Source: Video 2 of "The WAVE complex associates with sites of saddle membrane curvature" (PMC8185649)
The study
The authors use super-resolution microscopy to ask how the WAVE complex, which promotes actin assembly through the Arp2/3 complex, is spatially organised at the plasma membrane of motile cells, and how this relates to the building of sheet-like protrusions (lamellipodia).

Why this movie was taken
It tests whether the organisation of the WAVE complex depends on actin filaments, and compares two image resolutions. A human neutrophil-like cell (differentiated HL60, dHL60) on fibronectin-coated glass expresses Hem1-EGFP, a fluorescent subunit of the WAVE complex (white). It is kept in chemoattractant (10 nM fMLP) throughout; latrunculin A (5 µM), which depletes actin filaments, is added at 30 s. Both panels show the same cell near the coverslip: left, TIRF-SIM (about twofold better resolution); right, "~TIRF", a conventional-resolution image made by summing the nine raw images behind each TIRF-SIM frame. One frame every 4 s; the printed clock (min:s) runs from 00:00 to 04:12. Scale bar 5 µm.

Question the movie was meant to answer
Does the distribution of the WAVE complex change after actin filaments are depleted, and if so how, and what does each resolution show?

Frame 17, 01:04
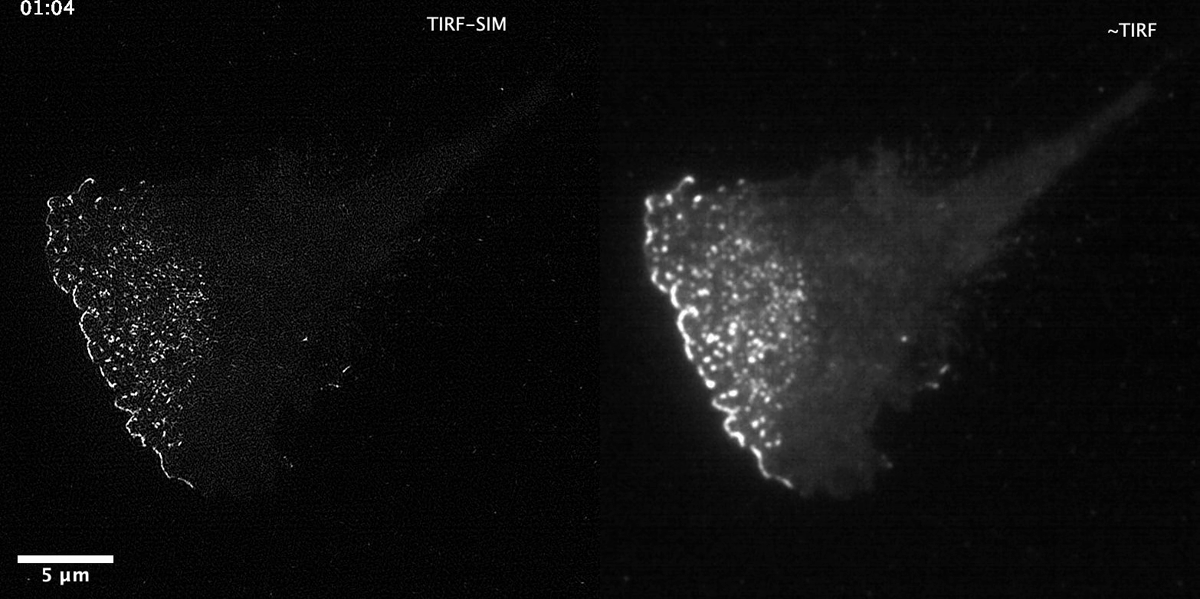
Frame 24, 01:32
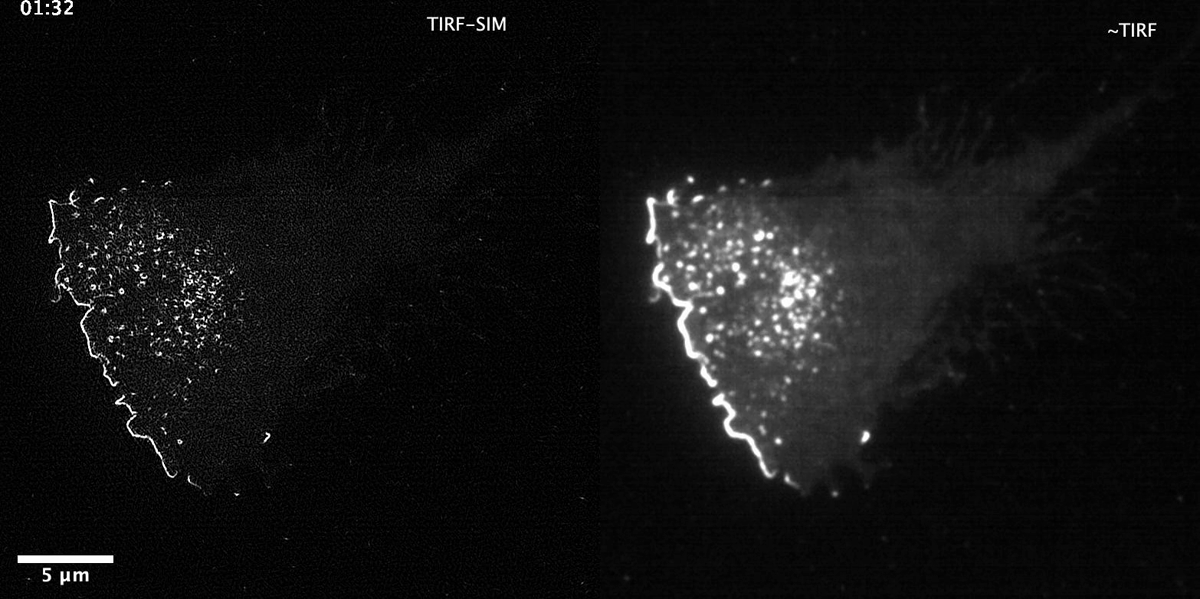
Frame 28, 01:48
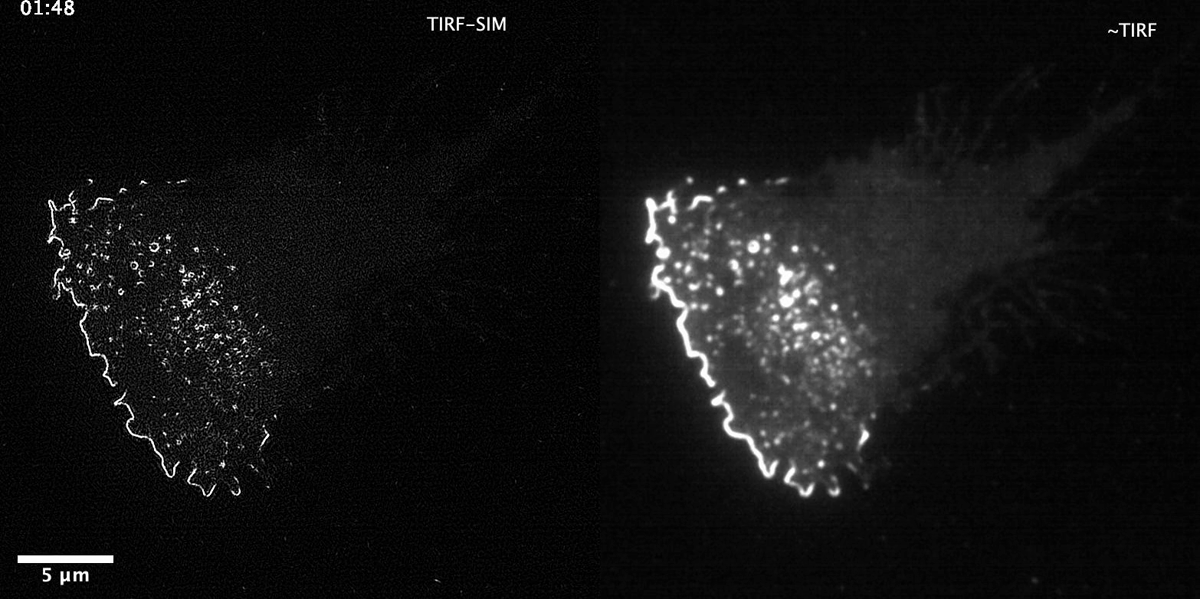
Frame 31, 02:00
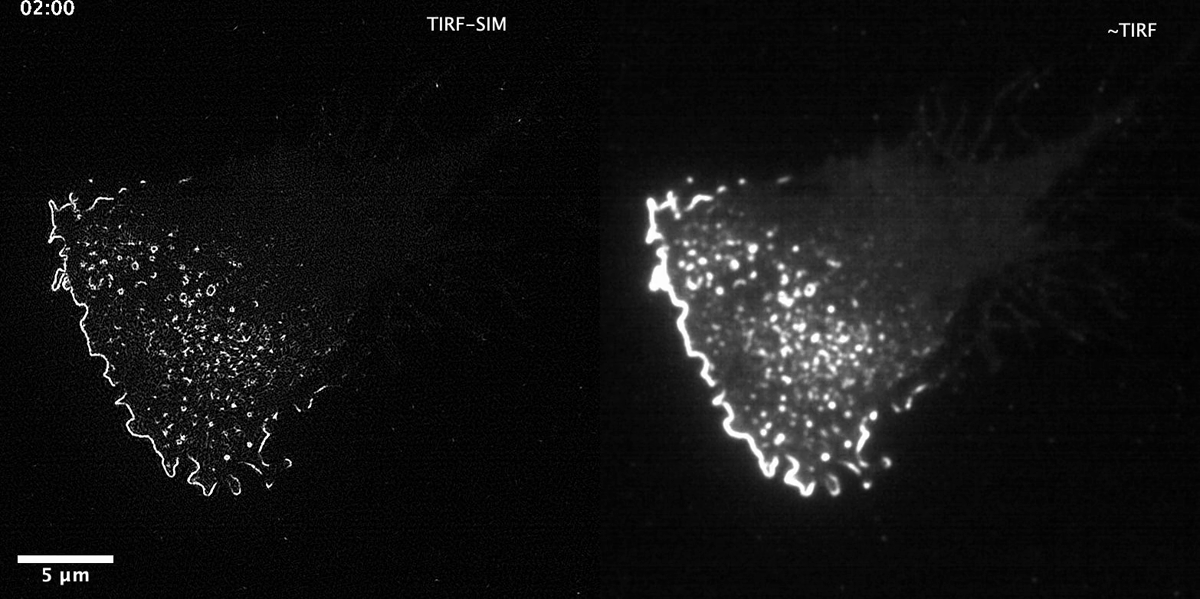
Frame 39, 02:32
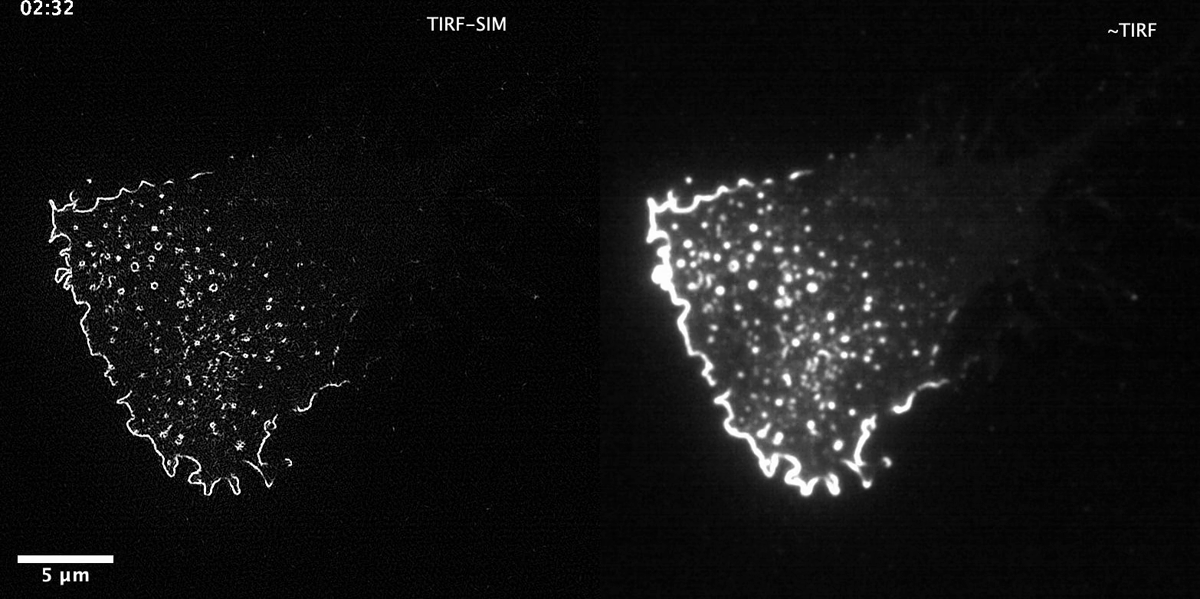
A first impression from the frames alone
A zone of fine WAVE puncta seems to travel across the ventral membrane about a minute or more after latrunculin, into an area that had just cleared. The frames show puncta clearing from the lower front by 01:32, leaving a bright patch farther back. From 01:40 fine puncta fill in progressively from that patch toward the lower and trailing side, and the cleared lower front is densely dotted again by about 01:56-02:00. The patch centre shifts by very roughly 3 µm in under 30 s, the same order as the speed of the front before the drug. Earlier neutrophil work reported Hem1 waves that depend on actin to remove WAVE, so a moving zone that empties and refills membrane under latrunculin would not be expected from slower removal alone. I infer that either an upstream signal (Rac or PIP3) propagates without actin, or residual filaments still drive removal. The notes call this 'spreading'; loss followed by refilling looks more like a pulse.

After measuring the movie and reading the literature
WAVE recruitment zone shifts across membrane after latrunculin
In one of one cell filmed through addition of an actin-removing drug, WAVE complex faded from part of the cell's underside and then built up further back and lower over about a minute; neither the cause nor whether it truly travels as a wave was tested.

First, what is missing. This is one event in one of one cell. No Rac, PIP3, actin or membrane signal was recorded with it, and none of the three other movies opened covers latrunculin addition. The one test of travel that could be run, onset against position, came out against a single front: plane-fit R² 0.30 and 0.05, middle half of onsets within about 6 s, no dependence on distance from the patch.

The WAVE complex marks where a neutrophil's front will push, and filaments are thought to help remove it. After latrunculin one expects build-up. The reader saw clearing followed by refilling and suggested a pulse.

Local clearing and refilling are real. The lower front falls from 9.1 (frame 19) to 0.5 (frame 26) and regains about 6 by frame 36. From frame 26 to 30 the interior centroid moves 2.9 µm while the footprint moves about 0.5 µm. Local texture shifts by at most one pixel per frame, so recruitment in place fits better than flow. Toward the trailing side alone, the rise spreads at roughly 0.3 µm/s.

But only 7-9 µm² cleared and refilled, against 34-42 µm² newly dotted after the drug. Filling begins at the patch border and at the lower tip and edge. The central patch does not empty, and total signal nearly doubles. A smaller downward shift, about 1.1 µm in 16 s, also happened before the drug. For puncta, 'spreading' is the safer word.

The haze between puncta peaks in three groups, frames 18-20, 24-26 and 31-33, then falls. This is the best remaining sign of a pulse, but it is weak: the zones were chosen by peak time, R² is 0.27, puncta also fall, and blur, bleaching and depletion of free Hem1 were not separated.

I favour shifting upstream activation at about 45%. In other cells of the paper rings need Rac-family activity, and PMC10553818 mentions Rac oscillations in latrunculin-treated differentiated HL-60 cells. Residual actin (25%) could explain the clearing; the phalloidin control does not cover this minute. Dictyostelium precedent is mixed: Ras and PIP3 waves survive latrunculin, Rac-side markers go quiet.

Fig. 2 B and C show end states of this experiment, not the sequence; Figs 1, 5-7 and S3-S5 were not opened. What is left as new is a WAVE-level sequence in one cell. Rac, actin and membrane probes imaged together through the first two minutes, in several cells, would decide it.

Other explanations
1. Residual filaments still removing WAVE at f20-26, 46-70 s after the drug (25%). For: front-low falls 9.1 to 0.5, and the zone was already shifting before the drug; a review states Hem-1 is negatively regulated by F-actin. Against: phalloidin not above randomised in Fig. S1D, but those are fixed latrunculin B cells, so this minute is untested. Explains the loss better than the refill.

2. Membrane necks appearing in spatial order as the cortex fails, WAVE following shape (15%). For: invaginations increase with the drug (Fig. 4C). Against: haze between puncta also rises. Not excluded.

3. Changed membrane-glass contact (10%). For: no dye; far-body signal falls, body1 44 to 28 and body2 33 to 20, which depletion of free Hem1 would also give. Against: the late zone's footprint was visible before filling, its haze was 42-56 to f26, footprint area 290-303 µm² (this mask uses the same signal).

4. Drift, scaling, bleaching (5%). Shift is at most 1 px, and neighbouring regions change in opposite directions in the same frames. Bleaching may add to late fading.

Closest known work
Nearest opened: PMC10553818. It cites 'previously observed oscillatory dynamics of Rac activity in latrunculin-treated differentiated HL-60 cells' and itself shows transient Rac with sustained PIP3 in latrunculin-treated undifferentiated cells. Same: cell type (for the cited work), drug class, dynamics upstream of WAVE. Different: Rac reporter rather than Hem1. Left as new: only the ventral, minute-scale sequence of WAVE loss and regain in one cell. The three papers it cites for the oscillations were not read; PMC3204061 was tried and is not in the collection, so they may contain more.

PMC6432713 (opened): Ras and PIP3 waves in Dictyostelium with latrunculin A and caffeine. Different organism and molecules.

PMC6413885 (opened): in latrunculin A, PIP3-marker patches persist but PAK1-GBD and RacGEF1 are quiescent; against extending those waves to the Rac layer.

PMC10332813 (review, opened): Hem-1 waves with negative regulation by F-actin.

PMC8185649 (source, opened): rings, not this sequence.

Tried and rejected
Plane-wave speed: R² 0.05-0.30, and the panels disagree (1.0 and 2.5 µm/s), so not used. Radial spread from the patch: no increase of onset with distance. Haze plane fit R² 0.27. Lateral motion of puncta: at most 1 px per frame. Empty wake at the central patch: not seen. First registration script failed, replaced in a check. Not done: a null for onset order, separation of haze from puncta blur, ring counts, single-punctum lifetimes, bleach correction.

